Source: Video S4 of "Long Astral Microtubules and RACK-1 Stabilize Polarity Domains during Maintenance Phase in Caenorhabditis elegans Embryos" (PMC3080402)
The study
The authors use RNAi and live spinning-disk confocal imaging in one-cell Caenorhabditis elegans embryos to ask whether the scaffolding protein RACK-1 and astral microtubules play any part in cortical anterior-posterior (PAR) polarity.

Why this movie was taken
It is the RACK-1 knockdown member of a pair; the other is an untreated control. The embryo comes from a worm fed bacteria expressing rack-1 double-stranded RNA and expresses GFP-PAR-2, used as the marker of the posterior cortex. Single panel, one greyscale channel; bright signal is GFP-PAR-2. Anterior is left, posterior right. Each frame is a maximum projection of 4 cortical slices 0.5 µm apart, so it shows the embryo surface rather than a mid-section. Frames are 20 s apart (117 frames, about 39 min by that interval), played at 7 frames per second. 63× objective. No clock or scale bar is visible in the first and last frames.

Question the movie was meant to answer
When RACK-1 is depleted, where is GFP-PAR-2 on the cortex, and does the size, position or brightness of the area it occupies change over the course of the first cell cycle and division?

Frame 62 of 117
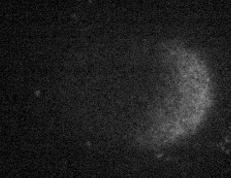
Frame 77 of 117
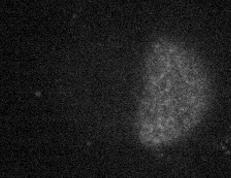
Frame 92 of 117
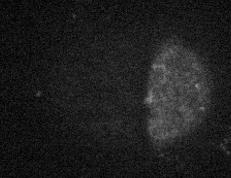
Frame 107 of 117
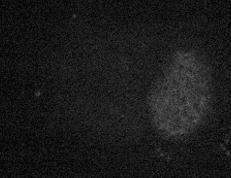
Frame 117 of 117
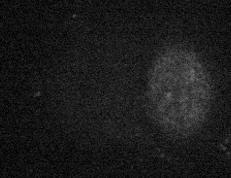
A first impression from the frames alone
Bright PAR-2 patches may be one feature carried from the pole to the furrow. Seen: a bright spot lies near the posterior pole at frame 83, patches lie mid-domain at frame 87, a bright line runs back from the front at frame 90, and a spot sits on the border at frame 92. All are at nearly the same lateral position, and the net displacement is roughly a third of the visible embryo length in about 3 min. The notes treat them as separate local contractions. Established: cortical flow toward the furrow occurs during cytokinesis in this embryo. Inference: a membrane fold or PAR-2 cluster rides that flow and is stretched and then absorbed at the border. That would make PAR-2 an accidental flow tracer and imply posterior PAR-2 can be delivered to the new cell contact. Sequential unrelated patches remain possible because only some frames are in the sheets.

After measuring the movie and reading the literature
Polar PAR-2 patch drifts toward the furrow
In one dividing worm embryo a bright patch of the polarity protein PAR-2 moves from beside the posterior pole toward the division furrow for about 100 seconds while fading, as one spot does in a control embryo; whether the same patch later reaches the border is undecided.

As the C. elegans zygote divides, its cortex flows from the poles toward the constricting ring. The question is whether bright GFP-PAR-2 patches in one rack-1(RNAi) embryo, seen in separate stills at the pole, mid-domain and border, are one object riding that flow.

First, what fails. The full journey is not established. By frame 88 the polar patch has lost about 80% of its peak summed signal, and the next bright object lies 12-14 px ahead. Frames 88-92 on their own are matched by 20% of frame-order shuffles. A separate patch appears mid-domain at frame 86 and reaches the front first. An unselected census finds only two tracks during furrowing, one furrow-ward, which is too few to show a general flow of patches, and bulk flow could not be measured.

What holds is one patch. It appears beside the posterior pole at frame 83 and by frame 88 has moved 20 px toward the furrow in 100 s with almost no sideways change. It is a diagonal in the kymograph, none of 60 shuffles matches it, and it is the strongest leftward path among 112 windows of the movie. Debris outside the embryo stayed nearly still and the domain front moved the other way. Brightness steps up at frame 83, so the patch may have entered the imaged slices then.

One control embryo has one comparable spot, moving 30 px furrow-ward in 80 s during furrowing; no shuffle matches it, although the census missed it and a rightward path elsewhere in that movie scores nearly as high as the best shuffle. The motion therefore does not need loss of RACK-1. Larger patches in the knockdown cannot be attributed with one embryo each.

Using the Fig. 2 bar, speeds are about 2-4 um/min, roughly those published for posterior myosin flow. Advection by cortical flow is the best explanation, but the cause is inferred: no myosin or membrane marker is present, and a travelling fold would look similar. Absorption at the border and delivery to the new contact were not seen.

The source paper shows the bright line in Fig. 2H without remark; Fig. 4 is mid-plane and ends too early. Its Discussion already says, citing earlier work, that PAR-2 is directed to the division site with myosin flow, and PAR-2 advection at an earlier phase has been measured. The finding is real for one patch and is an instance of known behaviour.

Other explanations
1. Sequential unrelated local patches. For: an independent patch arises at f86, the polar patch fades at f88, 88-92 alone is not exceptional. Against: f83-88 is one track, first of 112 windows. Probability about 0.55 for the f88-89 hand-over, about 0.06 for f83-88.
2. A travelling contraction or fold, no material transported. For: shape and brightness change every frame. Against: speed like published flow. Not testable without a membrane marker; 0.12.
3. Cell movement, drift or focus. For: brightness step at f83. Against: static debris, domain front moving the other way; 0.03.
4. RACK-1-specific clumping. For: authors report PAR-6 and DYN-1 clumps after knockdown; patches look larger and more numerous here. Against: a control spot moves similarly. One embryo each: 0.15 for size, below 0.05 for motion.
5. Membrane fold versus PAR-2 cluster. Cannot be separated in one channel; folds brighten any membrane protein (PMC6679585).

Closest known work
Nearest: PMC3080402 (source, opened): PAR-2 directed to the division site with myosin flow, citing ref. 45 (I recall Schenk et al. 2010, Development; not opened, not found). What is left as new is only that individual patches can be followed: 1 here, 1 in control.
PMC10238861 (opened, passages): PAR-1, PAR-2 and PAR-6 molecules are advected with cortical flow at establishment. Differs: single molecules, earlier phase.
PMC6803361 (opened, passages): myosin flow from posterior pole to equator at cytokinesis. Differs: myosin, not PAR-2.
PMC6063732 (opened, passages): cortex flows into the ring, more from posterior; does not address plasma membrane.
PMC6679585 (opened, passages): folds and filopodia give false enrichment of membrane proteins. Differs: no PAR-2 transport.
PMC9799973 (opened, passages): anterior-directed flows at polarization and cytokinesis; follows ECT-2.
PMC10709429, PMC3335856 (opened, passages): ring-directed flow; RAB-5 and PAR control; no PAR-2 patch carried to the furrow in what I read.

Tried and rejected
Patch cross-correlation as a flow map: too noisy. First straight-line scan: only a modest margin over shuffles, replaced by a free-path search and a scan of all windows. Unselected track census: too few tracks, at or near the shuffle rate, missed the control spot, so no claim of general patch flow is made. DYN-1-GFP as an independent flow tracer: no clear posterior tracks; clumps in S6 gather on the anterior side of the furrow. Drift and saturation excluded. Dropped: the third, parallel patch as a track. Not possible here: membrane or myosin marker, faster sampling, embryo replicates.

